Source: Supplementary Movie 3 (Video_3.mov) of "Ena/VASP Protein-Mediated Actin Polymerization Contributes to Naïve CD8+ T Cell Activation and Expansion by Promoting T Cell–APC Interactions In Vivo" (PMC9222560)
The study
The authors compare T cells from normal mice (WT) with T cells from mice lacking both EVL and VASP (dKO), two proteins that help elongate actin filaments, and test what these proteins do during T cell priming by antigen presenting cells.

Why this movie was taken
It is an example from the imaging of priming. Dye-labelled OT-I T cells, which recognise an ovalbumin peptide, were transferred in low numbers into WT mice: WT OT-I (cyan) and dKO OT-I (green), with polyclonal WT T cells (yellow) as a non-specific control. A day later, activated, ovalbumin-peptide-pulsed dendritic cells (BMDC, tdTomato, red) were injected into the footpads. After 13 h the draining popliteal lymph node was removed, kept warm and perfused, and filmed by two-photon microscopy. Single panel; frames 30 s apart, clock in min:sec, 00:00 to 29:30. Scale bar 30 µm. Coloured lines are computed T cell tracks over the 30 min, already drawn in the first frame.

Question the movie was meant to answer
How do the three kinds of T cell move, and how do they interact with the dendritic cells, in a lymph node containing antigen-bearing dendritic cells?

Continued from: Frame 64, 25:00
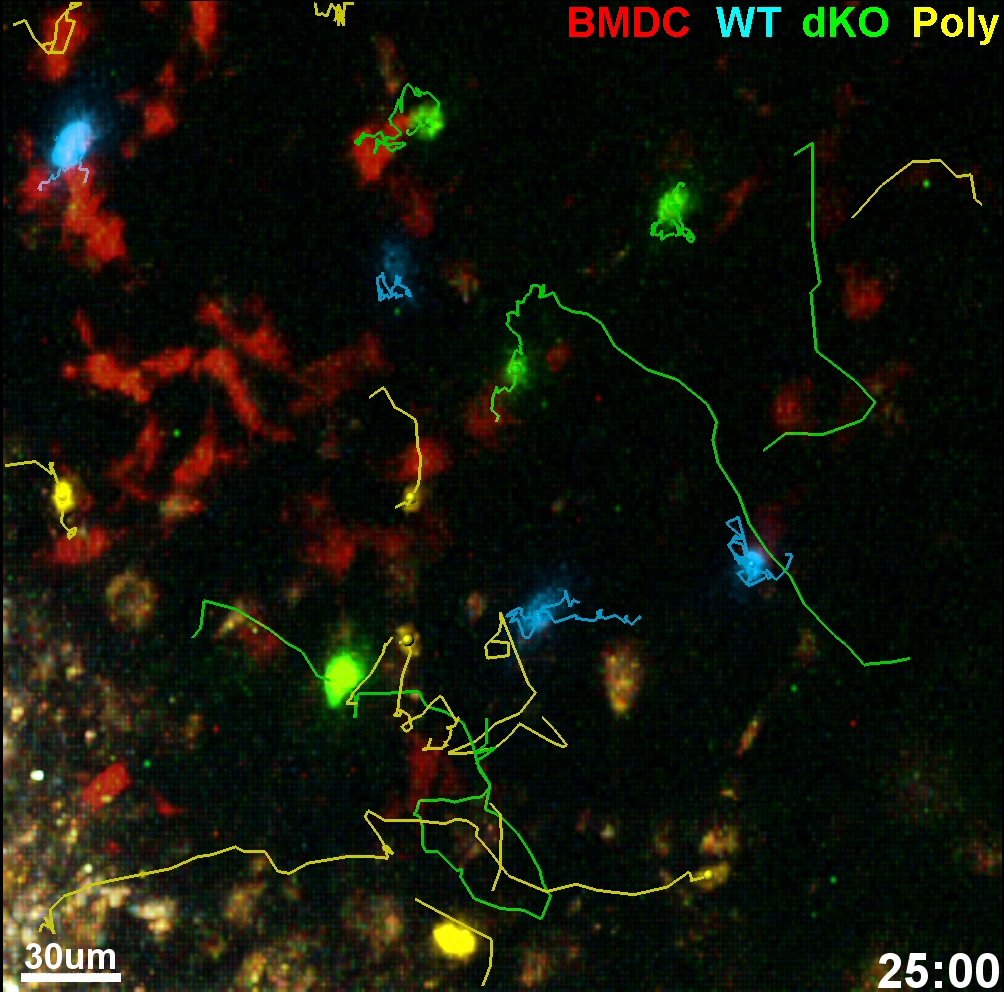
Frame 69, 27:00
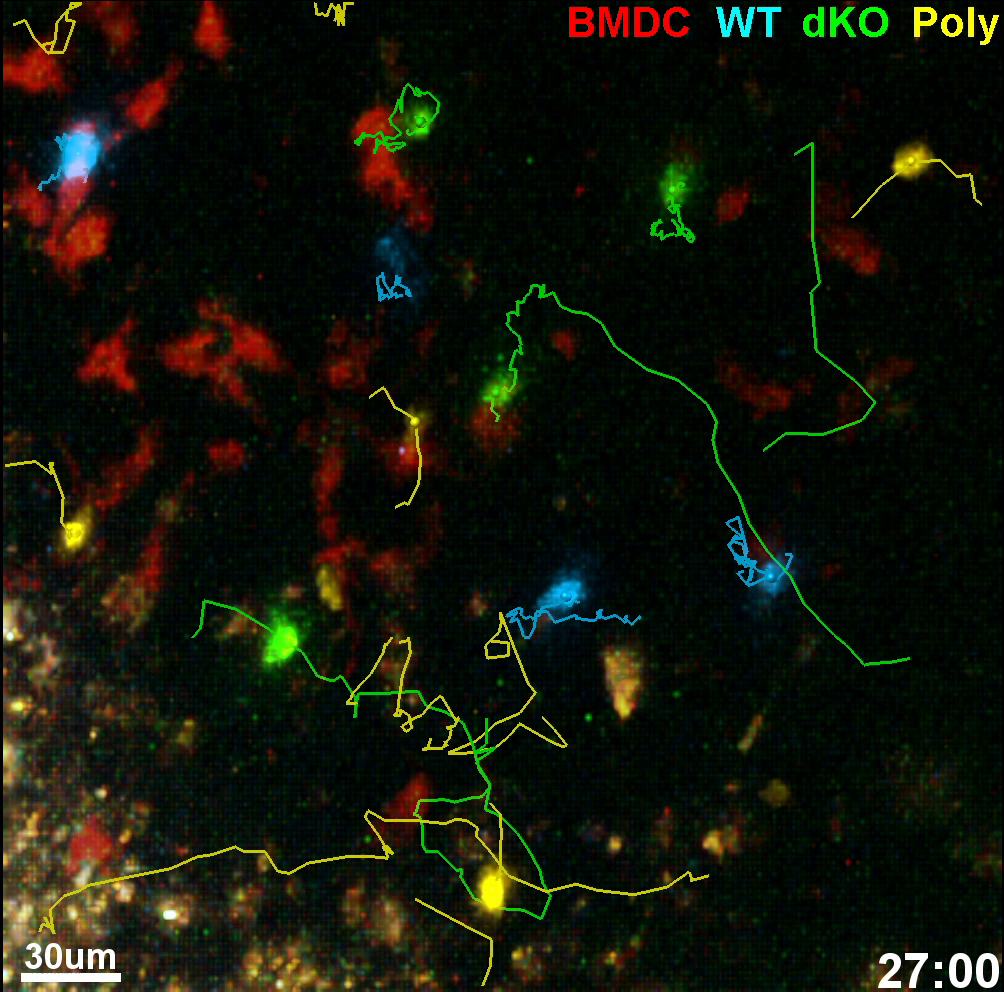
The first captured dKO cell closes up with its dendritic cell again. The partner spreads back against it by 25:30, and the T cell moves about 10 µm along and with it, so the gap just before was not a separation. A small separate dendritic cell fragment on the T cell's other side never touches it. The association thus appears to continue with one dendritic cell, as a yielding contact. The second dKO encounter is now about 9.5 min old: the T cell shifts only about 2 µm while its partner stretches, still abutting or nearly so.

The brightest dKO cell speeds up to about 18 µm/min toward a different dendritic cell from the one that had drawn away. That cell fades almost completely before the T cell arrives, probably by leaving the imaged depth, and the T cell slows to about 11 µm/min with only a stationary autofluorescent cell ahead. No dendritic cell contact can be shown here.

Polyclonal cells show brief scanning: one crosses a dendritic cell in about 2 min, and another leaves one at about 25 µm/min. A third lingers while its dendritic neighbour withdraws, without following.

The brightest WT cell shifts about 4 µm into its partner. The WT cell with the small dendritic cell moves about 7 µm as that partner dims, leaving contact uncertain.

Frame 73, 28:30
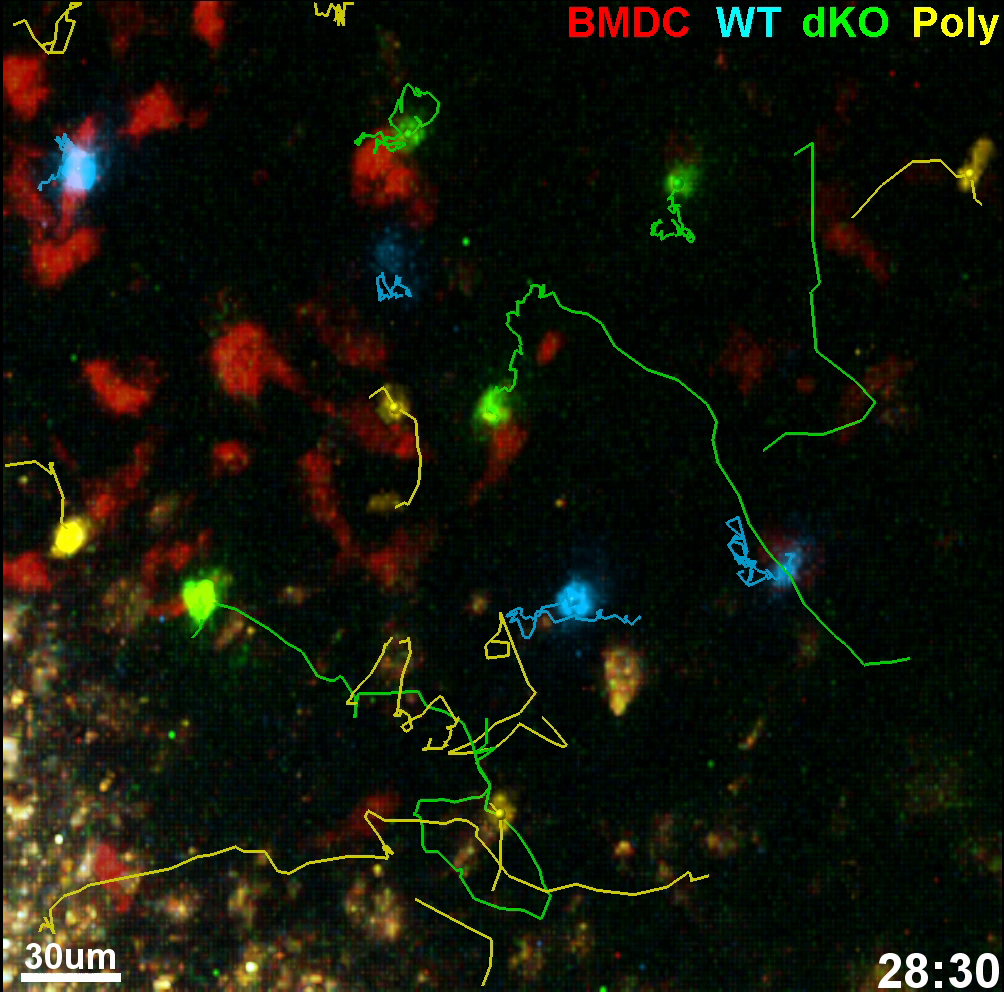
The brightest dKO OT-I cell keeps searching and reaches a dendritic cell at the end of this run. It covers about 28 µm in 1.5 min at roughly 12–25 µm/min, passes over a stationary autofluorescent cell without stopping, and ends against a thin dendritic cell process, still moving at about 18 µm/min on its last step. This cell searches well without EVL and VASP. Apart from its passage over the branched dendritic cell, its recent run gave it little clear contact, so it has had few chances to stop.

The other two engaged dKO cells behave differently. The second encounter, now about 11 min old, persists as its T cell moves about 5 µm toward a partner that rounds up. The first captured cell also shifts about 5 µm and stays against its dendritic cell as that partner stretches out a tail. The local dKO cell that had no clear partner now abuts a dim dendritic cell, probably lying partly out of the imaged depth, so its slowness may also reflect contact.

The brightest WT cell remains apposed. The WT cell with the small dendritic cell moves about 5 µm, and dim dendritic signal again flanks it, making continued contact more likely.

Two polyclonal cells crawl about 18 and 24 µm; another creeps about 8 µm beside a dendritic cell, so slow apposition still does not prove recognition.

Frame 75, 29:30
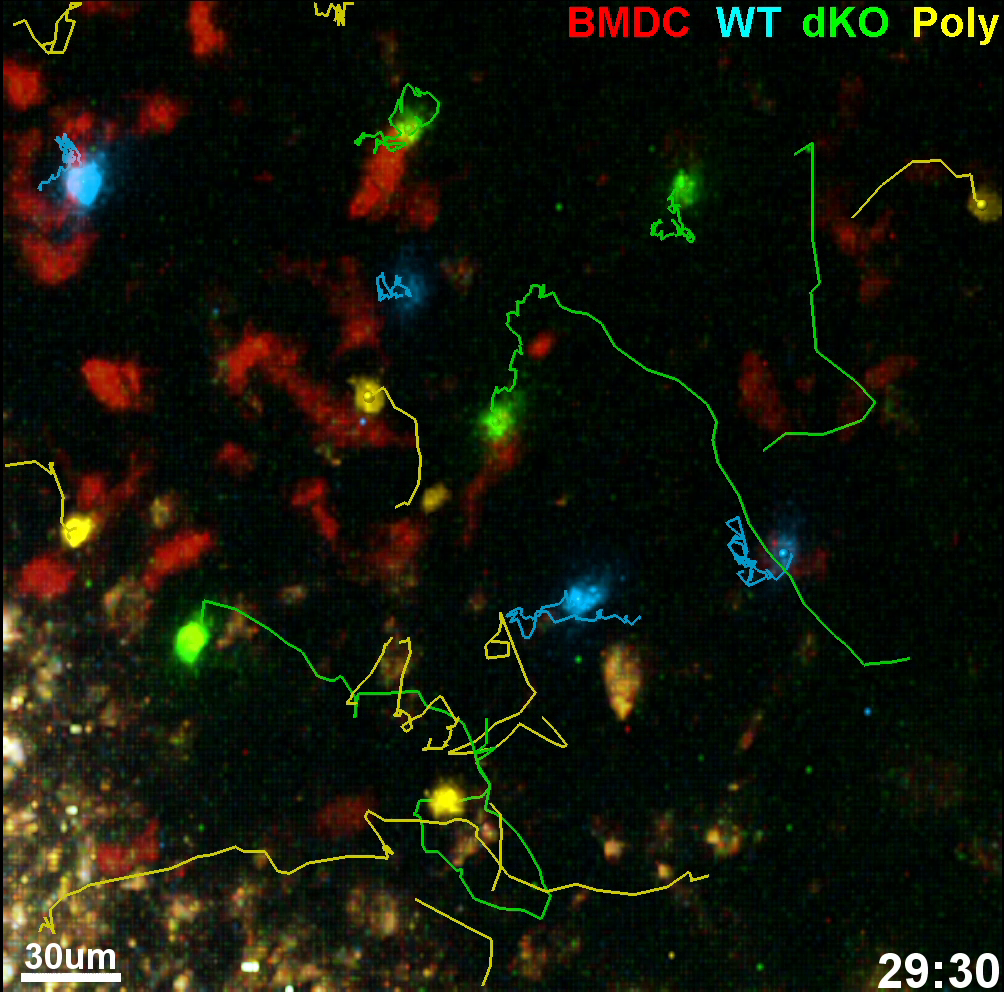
The brightest dKO OT-I cell breaks off a brief dendritic cell encounter. It stays against the process it had just reached for about 30 s, then turns sharply away, elongates and crawls about 13 µm in a minute, slowing from roughly 16 to 10 µm/min and rounding up with no partner touching it. Its motor and turning work without EVL and VASP, but weak adhesion and absent recognition remain indistinguishable.

The second dKO encounter, now about 12 min old, holds while its partner stretches. The first captured cell moves about 5 µm with its dendritic cell, still apposed after nearly 20 min. The brightest WT cell and the one with the small dendritic cell each slide about 5 µm, with dendritic cells still beside them. Two polyclonal cells move about 10–12 µm, one along a dendritic cell, while another barely moves.

Overall, WT OT-I cells stay local or drift slowly, dKO cells range from persistent association to departure, and polyclonal cells mostly roam. This suggests that EVL and VASP are dispensable for crawling and initial arrest; any role in contact stability needs many more cells.

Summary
Naïve CD8+ T cells crawl by actin polymerisation, scan dendritic cells and slow when receptor signalling and adhesion engage. Both states appear here. All four WT OT-I cells are slow, at roughly 2–3 µm/min. Three stay local; the brightest remains apposed to dendritic cells that keep reshaping, and another stays with a small dendritic cell that moves around it. The fourth drifts about 40 µm in 20 min with no clear partner.

Among cells lacking EVL and VASP, two run at about 15–20 µm/min early on. One slows as it turns beside a faint dendritic cell, speeds up and leaves view after 06:30. The other brushes one dendritic cell at 08:30 without stopping, meets a second by 10:00, slows to a few µm/min and is still against it at 29:30, apart from a brief gap near 25:00. A local dKO cell meets a dendritic cell by 17:30 and keeps it for about 12 min. The brightest dKO cell alternates runs and pauses; it passes over a branched dendritic cell near 22:00 and touches another briefly near 28:30. One further dKO cell stays local, with no clear partner until it abuts a dim dendritic cell after 27:00. Most polyclonal cells crawl in stop-and-go bursts, but one stays beside a dendritic cell for about 6 min.

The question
The movie answers this partly. WT OT-I cells are mostly confined, two of them with lasting dendritic cell associations (00:00 to 29:30). dKO OT-I cells are mixed: fast search and passes without stopping (00:00–09:00), slowing and lasting association (09:30, 17:30, 23:30, 29:30), and brief encounters followed by departure in one cell (22:00, 28:30–29:30). Polyclonal cells mostly roam, with some stays of minutes (16:30–22:30).

Crawling and initial arrest therefore do not require EVL and VASP; in the paper's recording without antigen (Supplementary Movie 1), dKO T cells also crawl widely. Whether their loss weakens contacts stays open: each group has only a few cells, some leave the imaged depth, overlap does not prove membrane contact, a polyclonal cell can linger for minutes, and no signalling reporter shows recognition.

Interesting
1. Slow OT-I cells without a clear labelled partner. One WT cell drifts slowly and one dKO cell stays local, although the latter ends against a dim dendritic cell. They may be held by unlabelled resident dendritic cells that acquired peptide, by cells partly outside the imaged depth, or by lasting signals from an earlier contact. The slowness is clear, its cause uncertain. Imaging with CD11c-YFP hosts and a calcium reporter would test this.

2. Contacts that move. Dendritic cells pass around T cells, and T cells follow or slide, in both genotypes. This suggests mobile junctions rather than fixed synapses, with dendritic cell motility setting which surface is scanned. I am moderately sure of the movement, less of the junction type. LFA-1 blockade and labelled-membrane imaging in 3D would test it.

3. Divergent dKO behaviour. The brightest dKO cell leaves its two clear dendritic cell encounters while two others stay, and one of those two had first passed another dendritic cell. Activation state, peptide density on each dendritic cell or weak adhesion could explain it. With so few cells, confidence is low. A Nur77-GFP or calcium reporter, with graded peptide doses and many WT and dKO cells, would separate failed recognition from failed holding.

